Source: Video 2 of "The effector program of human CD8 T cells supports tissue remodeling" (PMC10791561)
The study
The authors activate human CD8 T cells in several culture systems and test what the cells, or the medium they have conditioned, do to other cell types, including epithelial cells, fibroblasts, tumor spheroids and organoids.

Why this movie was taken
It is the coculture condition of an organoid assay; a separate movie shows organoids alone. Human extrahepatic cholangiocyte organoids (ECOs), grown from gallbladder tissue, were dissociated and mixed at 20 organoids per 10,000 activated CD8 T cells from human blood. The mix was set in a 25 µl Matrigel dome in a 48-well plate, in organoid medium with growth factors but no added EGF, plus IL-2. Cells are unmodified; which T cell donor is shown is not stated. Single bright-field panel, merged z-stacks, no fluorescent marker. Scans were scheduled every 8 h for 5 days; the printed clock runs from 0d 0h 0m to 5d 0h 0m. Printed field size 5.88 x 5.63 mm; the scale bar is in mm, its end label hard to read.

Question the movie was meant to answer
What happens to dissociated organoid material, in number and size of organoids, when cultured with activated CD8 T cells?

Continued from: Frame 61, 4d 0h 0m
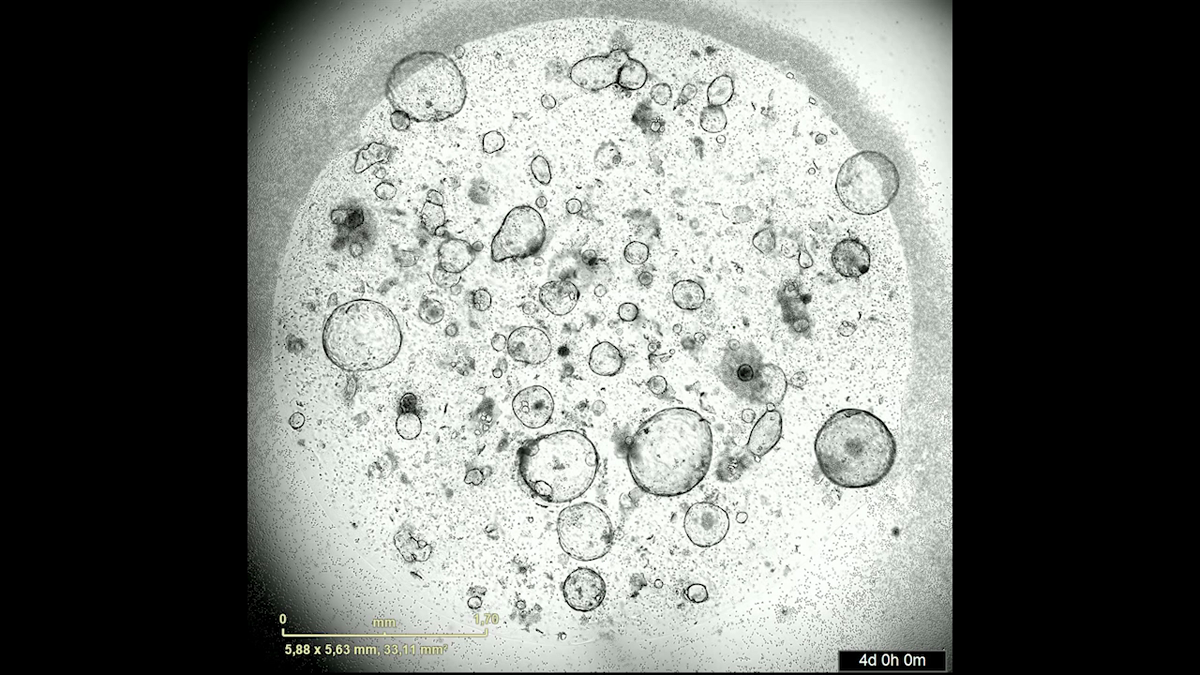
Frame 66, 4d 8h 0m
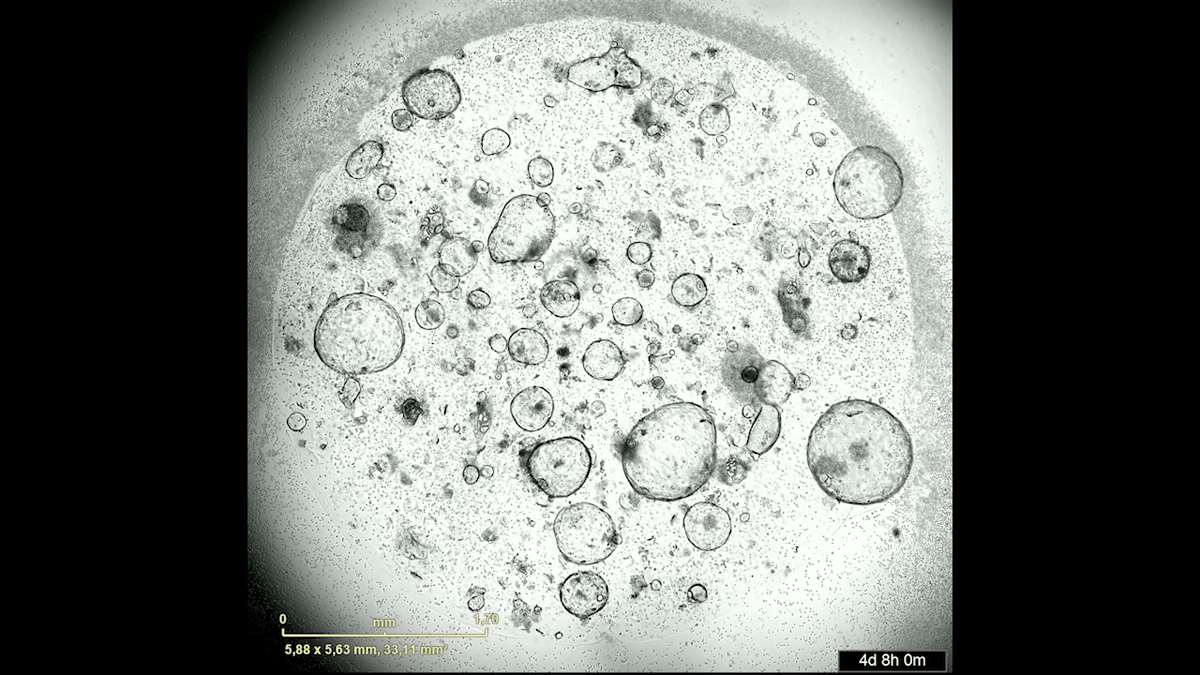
The deflated epithelium has resealed and resumed pumping, while other cysts now leak, so release and refilling continue cyst by cyst. The largest rebounded from about 660 to 870 µm, more than doubling its volume in 8 h. Its wall was therefore stretchable and its cells still secreting, so the last contraction was reversible pressure loss, not epithelial death. The pear-shaped cyst refilled and rounded to about 570 µm, and the one below the centre reached about 800 µm.

In the same medium, the lobed cyst shrank from about 640 to 510 µm and one near the dome's margin from about 620 to 450 µm, which again points to local wall failure. Beside that cyst, a crumpled sac has become a smooth oval.

Near the top, the thick partition between the joined sacs has shrunk to a short remnant inside one continuous outline, so their lumens have probably opened into each other. In other epithelial cysts rising pressure drives such fusion toward a single lumen [PMC12238380]. Some losses may last: a wrinkled sac near the opposite margin and a small oval near the top are reduced to faint shreds, and an oval cyst above the centre has crumpled into small folds. Pressure or T-cell injury could explain these, but most cysts survive among the fine dots.

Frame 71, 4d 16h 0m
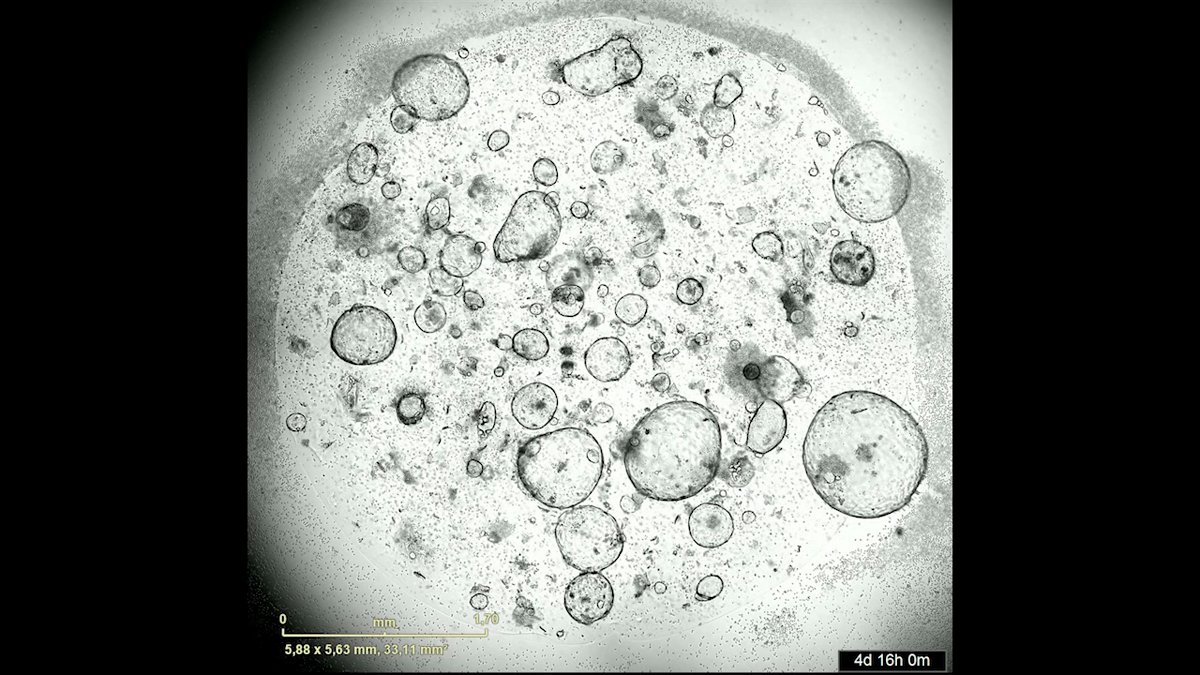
The epithelium is again filling more than it leaks, and folded fragments are still opening after four and a half days, so cells beside the T cells can still seal and secrete. The largest cyst grew from about 870 to 1,040 µm, enclosing roughly 70% more fluid. The lobed cyst refilled from about 510 to 700 µm and the leaking margin cyst from 450 to about 600 µm. The fused sacs near the top swelled into one large cyst roughly 650 µm long with a scrap of partition still inside, as expected once their lumens connected.

On the opposite side, a cyst shrank from about 740 to 540 µm, but its smooth, darker wall suggests pressure release and recoil. Nearby, a compact dark body has opened into a thick-walled ring, and the oval cyst that had crumpled into small folds has refilled. The small top oval I listed as possibly lost has reinflated, so its epithelium was viable; another small cyst near the centre is now a faint arc.

The peripheral band, probably T cells, has shifted and spread, perhaps through medium movement, and general killing is still not evident.

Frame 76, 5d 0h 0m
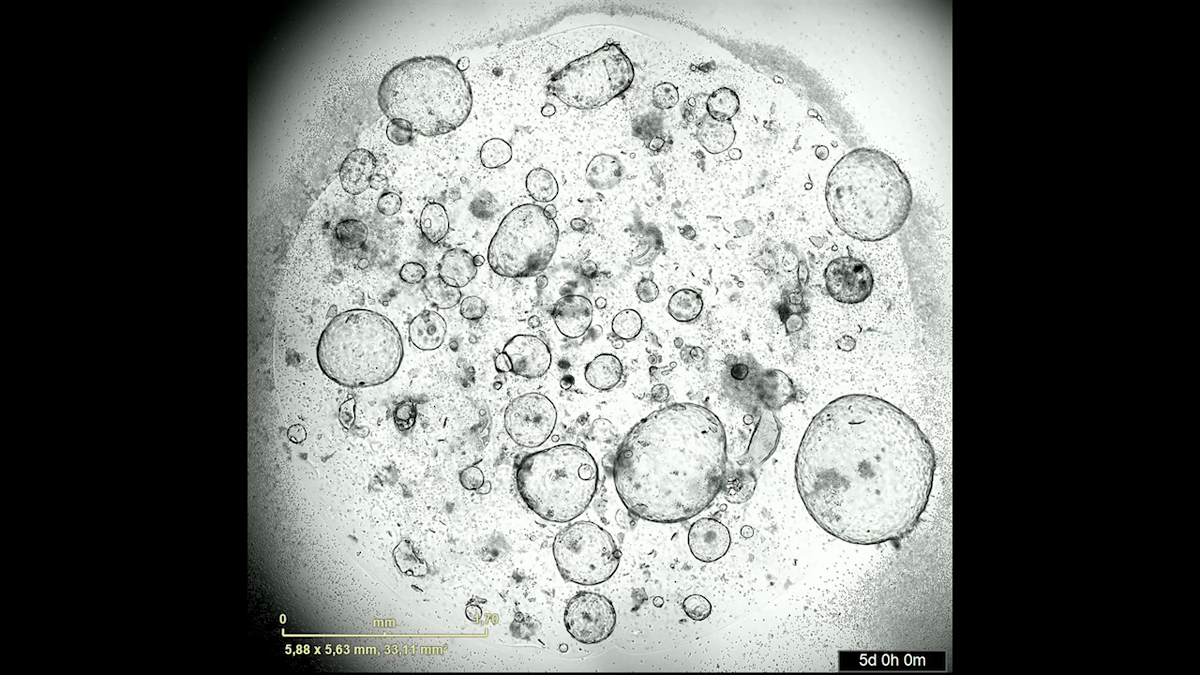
The epithelium ends the five days still sealing and secreting, and net filling outweighs local leaks. The largest cyst grew from about 1,040 to 1,140 by 1,250 µm, and the one below the centre from about 810 to 960 µm. Opposite, the cyst that had recoiled to 540 µm refilled to about 680 µm, so that deflation too was reversible. A half-folded cyst near the centre refilled into a sphere, and the wrinkled margin sac I had listed as possibly lost, last seen as a grainy patch, is again an irregular sac. Its epithelium had therefore survived a 16 h collapse.

Meanwhile the oval beside the largest cysts collapsed into a limp crescent, the newly opened thick-walled ring crumpled, and a small cyst toward the margin lost its outline, as it had at 104 h before refilling. Pressure or T-cell injury could explain these, and some may again be temporary.

The outer band, probably T cells, thinned and pulled away from part of the dome's edge, perhaps dispersed by medium. Small fragments beside activated T cells have thus become many large cysts, arguing against general killing. The dome with organoids alone ends with about half a dozen cysts, the largest near 500 µm, among flat, spread sheets, so the T cells probably promoted cyst growth.

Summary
Cholangiocytes rebuild organoids by sealing wall fragments around a lumen, then enlarging it through fluid secretion, wall stretch and probably division. At 0 h the epithelium was mostly torn sheets, small rings and a few dense bodies. Some fragments had resealed and inflated by 8 h, and by 40 h about a dozen clear cysts were present, the largest about 350 µm. Growth then accelerated: a folded body opened to about 480 µm between 48 and 56 h, and by 80 h dozens of cysts filled the dome, the largest about 830 µm. Filling was not steady. That cyst fell from about 920 to 660 µm by 96 h, then refilled to about 1,140 by 1,250 µm by 120 h. Other cysts fused, including a cluster of sacs that became one large cyst by 112 h, and several that crumpled later refilled. Fine dots, probably T cells, rose in clear gel from about 140 per mm² at 0 h to about 290 at 40 h and 370 at 72 h, then fell to about 260 by 120 h. A thick band of them surrounded much of the dome by 56 h. Their accumulation coincided with epithelial growth rather than general loss.

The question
Beside activated CD8 T cells, dissociated organoid material formed many more large hollow organoids, and most kept growing. Cysts over about 200 µm went from almost none at 0 h to about 8 at 1d 16h, two dozen at 3d 8h and 35 at 5d, and the biggest exceeded 1 mm. The organoids-alone movie ends with about half a dozen, the largest near 500 µm after a peak near 640 µm, while most of its fragments spread into flat sheets. The T-cell coculture therefore raised both number and size of large organoids, subject to one dome each and no donor replicates here. Total number is less certain, because small rings were plentiful at the start, cysts merge, and depth is flattened. A separate movie with CD8-conditioned medium also gives many large cysts, against few in its own control, so secreted factors may be enough. Which factor acts, EGFR ligands for example, cannot be read from these movies.

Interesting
1. Large cysts deflate and refill out of step with their neighbours (2d 8h to 5d). The same happens without T cells: the main cyst in the organoids-alone dome fell from about 480 to 400 µm, refilled to 640 and dropped to 490 µm between 80 and 104 h. Leak and resealing under pressure is therefore likely, as proposed for other organoids [PMC7903752], though T cells might still alter its frequency. Imaging every few minutes with fluorescent dextran, with and without T cells or chloride-transport inhibitors, would test it.

2. The dots form a band outside the dome with a sharp inner edge, absent without T cells. T cells may proliferate and leave the Matrigel, or simply settle at its foot. The band is certain and its T-cell identity likely; its cause is open. Tracking labelled T cells with dye dilution, including domes without epithelium, would separate these.

3. Dense bodies with grainy halos persist while nearby cysts expand, most clearly from 3d 8h to 5d. Clumps in the organoids-alone dome also have grainy fringes, so a halo need not mean T-cell attack. Clustered T cells, shed epithelium or defocused tissue remain possible, and local killing might coexist with overall growth. My confidence is low. Confocal staining for CD8, EpCAM and cleaved caspase-3 would show which.

